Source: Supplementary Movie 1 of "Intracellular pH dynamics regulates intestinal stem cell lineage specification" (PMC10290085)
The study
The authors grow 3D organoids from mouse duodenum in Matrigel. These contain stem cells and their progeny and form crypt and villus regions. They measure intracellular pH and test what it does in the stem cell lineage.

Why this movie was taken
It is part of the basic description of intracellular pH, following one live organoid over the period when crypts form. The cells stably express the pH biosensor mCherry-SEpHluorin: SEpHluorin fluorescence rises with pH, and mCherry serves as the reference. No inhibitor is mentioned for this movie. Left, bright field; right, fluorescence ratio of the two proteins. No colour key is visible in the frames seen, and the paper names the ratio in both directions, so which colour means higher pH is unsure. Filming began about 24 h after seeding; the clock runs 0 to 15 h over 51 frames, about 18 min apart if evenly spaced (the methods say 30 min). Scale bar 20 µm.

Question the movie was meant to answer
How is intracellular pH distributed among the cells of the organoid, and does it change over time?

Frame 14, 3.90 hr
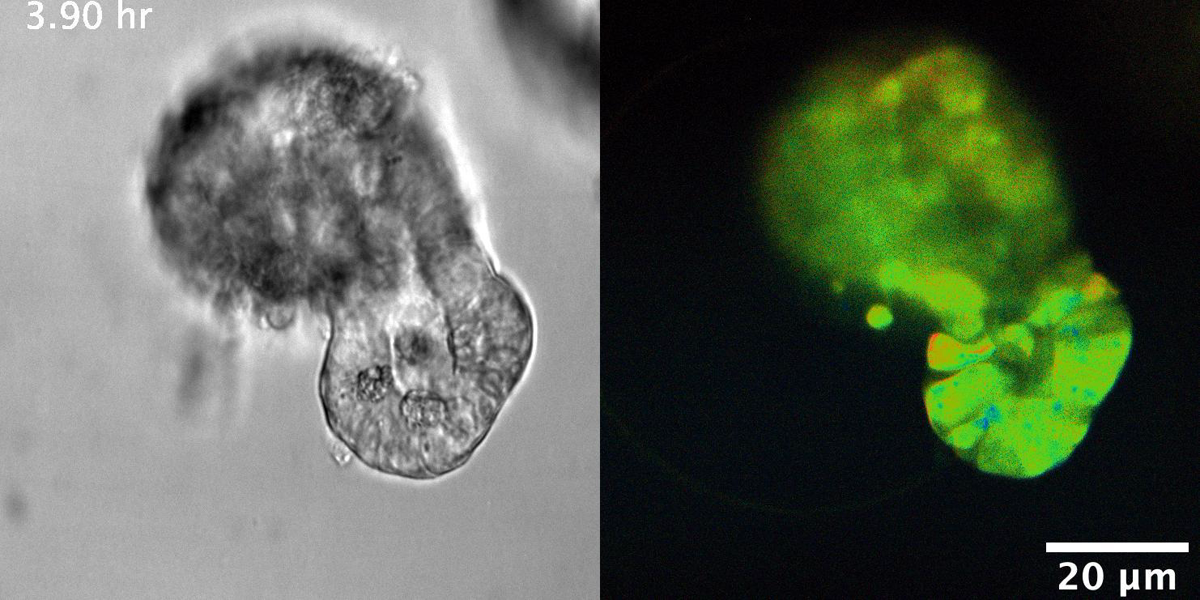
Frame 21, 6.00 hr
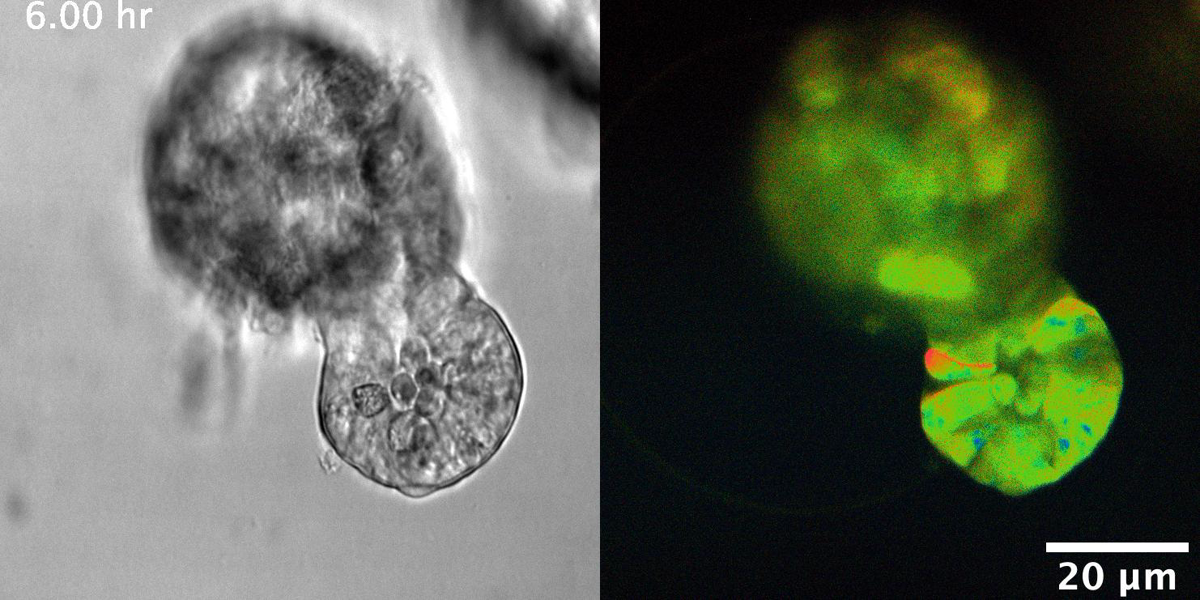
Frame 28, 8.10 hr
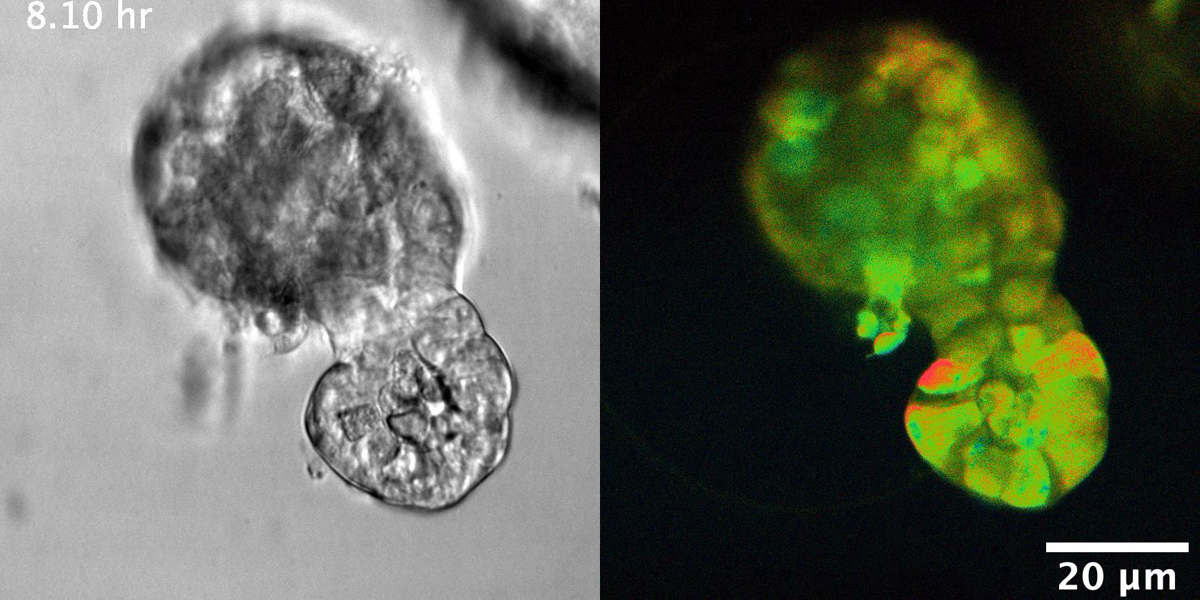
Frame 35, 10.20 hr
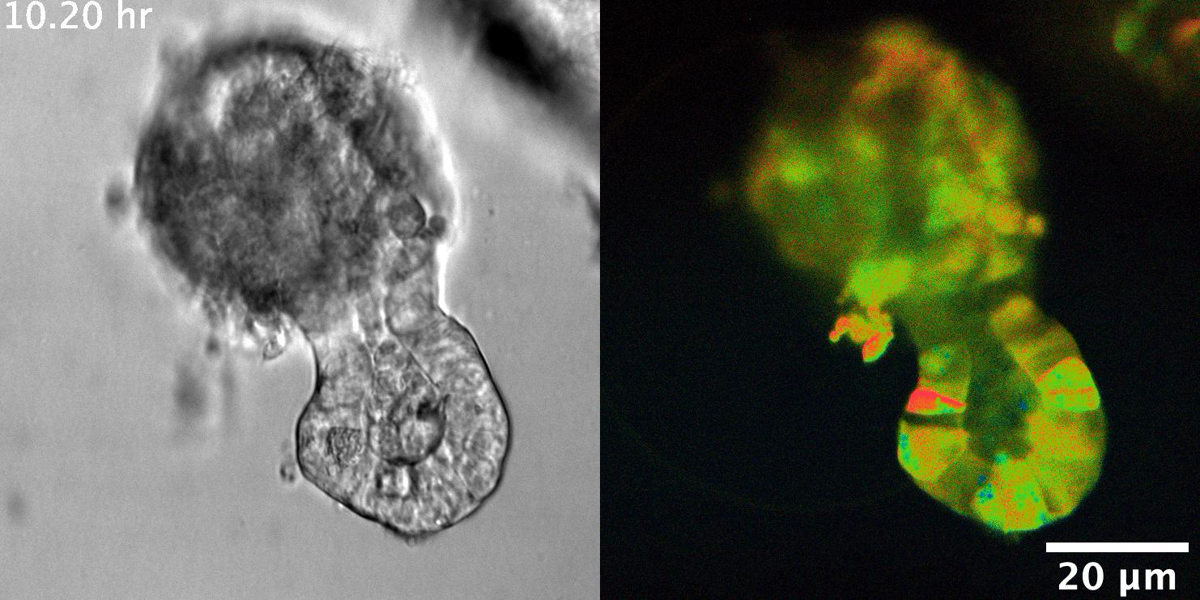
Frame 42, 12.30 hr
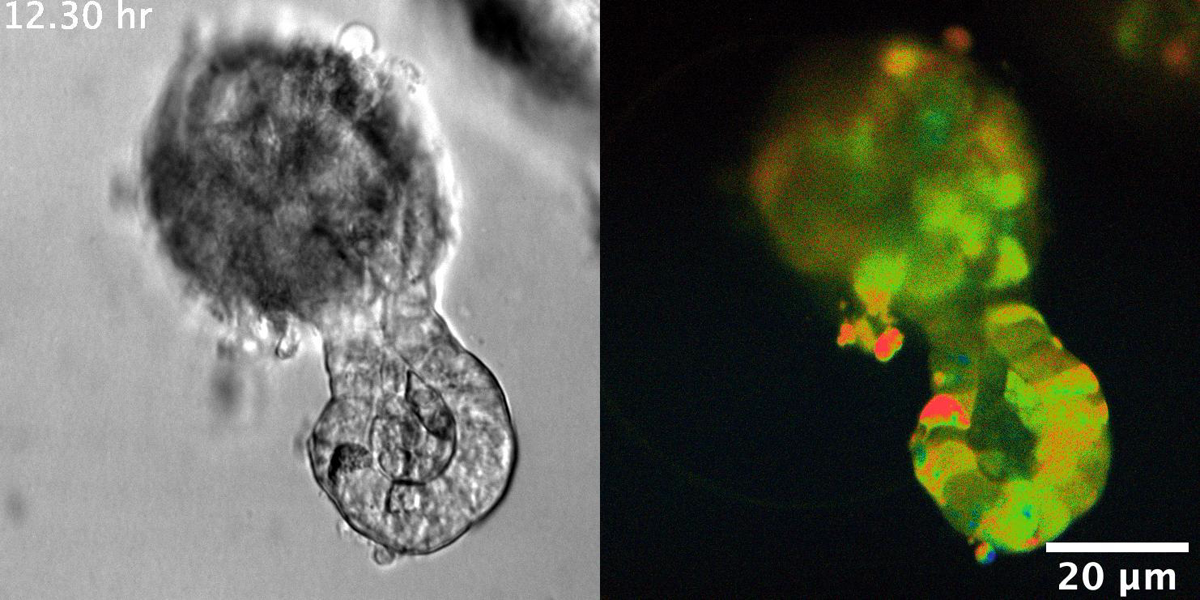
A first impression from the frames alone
A flask-shaped neck cell with a thin process to the lumen holds an extreme sensor ratio for about 12 h. Seen: a basal edge diverges by 2.4 h and a clear basal wedge by 3.0 h. From 5.1 to 7.2 h the divergent signal is a broad basal blob with a very thin, sharp line running along one lateral border to the lumen. At 7.5 h this line bends around a sensor-poor pocket. It later becomes a band, then a dome at the end of the display scale. Known: cytosolic protons normally equilibrate quickly, so a sharp boundary lasting hours should not lie within one cytoplasm. Enteroendocrine and tuft cells often have a broad base and a narrow apical process. Inference: this may be a separate, slender cell wedged beside an ordinary one, possibly an early secretory cell with its own pH state, rather than a gradient within one cell. The study's link between pH and lineage makes this outlier worth following. Stress or channel offset along a thin border remain alternatives.

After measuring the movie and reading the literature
One slim neck cell shows highest sensor ratio
In the one organoid filmed, a single narrow region at the crypt neck, probably one cell, reads far higher on an uncalibrated pH sensor than the rest of the bud wall for many hours and briefly shows a thin strand towards the gut cavity, but the movie cannot show whether its pH is really higher or what kind of cell it is.

What is missing comes first: this movie has no membrane channel, raw channels, lineage or death marker, and the authors told reviewers that pH calibration was not feasible in the time-lapse, although its caption says the ratios are calibrated. So pH, identity and cause are untested.

What is seen is one outlier in one organoid. Red means high ratio (Fig. 1d key). Near-ceiling signal fills part of the inner crypt neck in 31 of 31 frames from 21 to 51, and in none of frames 9-20; in the 17 listed frames from 21 no comparable object of 15 px or more lay elsewhere in the bud. Before that, the wedge is weak and intermittent, and at frame 10 the cell below has a similar rim. The first reader was right about place and persistence, but not about an extreme state from the start. Figure panels match frames at 30 min each, so frames 9-51 last probably 21 h, not 12 h.

The thin line appears at frames 21-26 and 33-35. It is strong at 22-24 but only 0.57-0.85 um wide, at the limit of the lens, flanked by cyan, and separate from the blob at the strict threshold. Weaker red rims occur on other cells. A channel offset of 4 px is excluded, 1-2 px is not. Offset cannot make the broad blob or dome, but could contribute to the line.

The argument that a sharp boundary means a cell border holds only in part: the line is sharp, the blob grades over about 3 um. Overlap of two cells explains this best. Together with the bend at frame 26 and the later bounded dome, it favours a separate slender cell (about 65%).

Higher pH is plausible, since the paper finds higher pH at the neck. But debris also reaches the ceiling, though later than this cell, the bud drifts red, and sensor expression varies between cells. Death is disfavoured because the cell stays in the wall.

Identity rests on shape. Enteroendocrine cells in mini-guts are flask-shaped (PMC3935946), and ATOH1+ neck cells can be thin crescents, but a squeezed progenitor fits too.

The source paper arrowheads this cell in Fig. 1d as 'growing crypt'. What remains new is small: a single slender outlier above its immediate neighbours, n = 1. The original z-stack, with unclipped channels, would settle much of it.

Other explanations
1. Non-pH sensor or spectral state (green autofluorescence, faster SEpHluorin maturation, cleavage, mCherry loss), about 35% as main cause of the high ratio. FOR: debris at the neck also reaches near-ceiling; whole bud drifts red; authors call villus ratios unreliable from background. AGAINST: neighbours under the same illumination stay yellow-green; the cell leads the debris, reaching 10% of its late level at f21 and 50% at f34, versus f34 and f39, so it is not the same event.
2. Dying or permeabilised cell near medium pH, about 15%. FOR: debris resemblance. AGAINST: stays in the wall to f51; bright field shows no fragmentation there. No death marker.
3. Channel offset or motion: about 25% as main contributor to the line, <5% for blob and dome. FOR: cyan flank, upper-edge rims elsewhere. AGAINST: no stable dipole, 4-px offset excluded; the line bends at f26. 1-2 px is not excluded.
4. One cell with a real base-to-lumen pH gradient, about 10%. FOR: smooth blob gradient. AGAINST: sharp line and proton mobility; overlap in z gives the same gradient.
5. For identity, an ordinary neck progenitor or enterocyte squeezed by bud growth, about 50%. FOR: Fig. 1c column and neck points spread widely.

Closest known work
Nearest: PMC10290085 (source, opened). Same cell arrowheaded in Fig. 1d; neck pHi higher than base. Left as new: only that a single slender outlier exceeds its immediate neighbours, with a transient apical strand, n = 1.
PMC3935946 (opened): Cck-GFP enteroendocrine cells in mouse mini-guts have classic flask shape; no pH.
PMC7862550 (opened, passages): review of pHi along the crypt axis and in organoid stem cells; the passages read give no persistent single-cell outlier.
Searches on single-cell, secretory, tuft/enteroendocrine pHi, dying-cell ratio and intracellular gradients returned nothing closer (titles and openings only).

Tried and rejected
Fixed misregistration: bud-outline rims are bluer below and right, which goes against my reading but mixes in dim-edge effects; the gradient-direction fit finds no stable dipole; the shift control detects 4 px, hardly 1-2 px, so a small offset stays open. Continuous extreme signal from f9: rejected, 0 of 12 frames f9-20 pass. Line unique to this cell: rejected. Sharp boundary for the blob: rejected. Cell and debris as one simultaneous event: rejected, the cell leads. Repeated frames: none. Bright field shows no clear border or granules identifying the cell. True ratio: not recoverable from a clipped colour display.

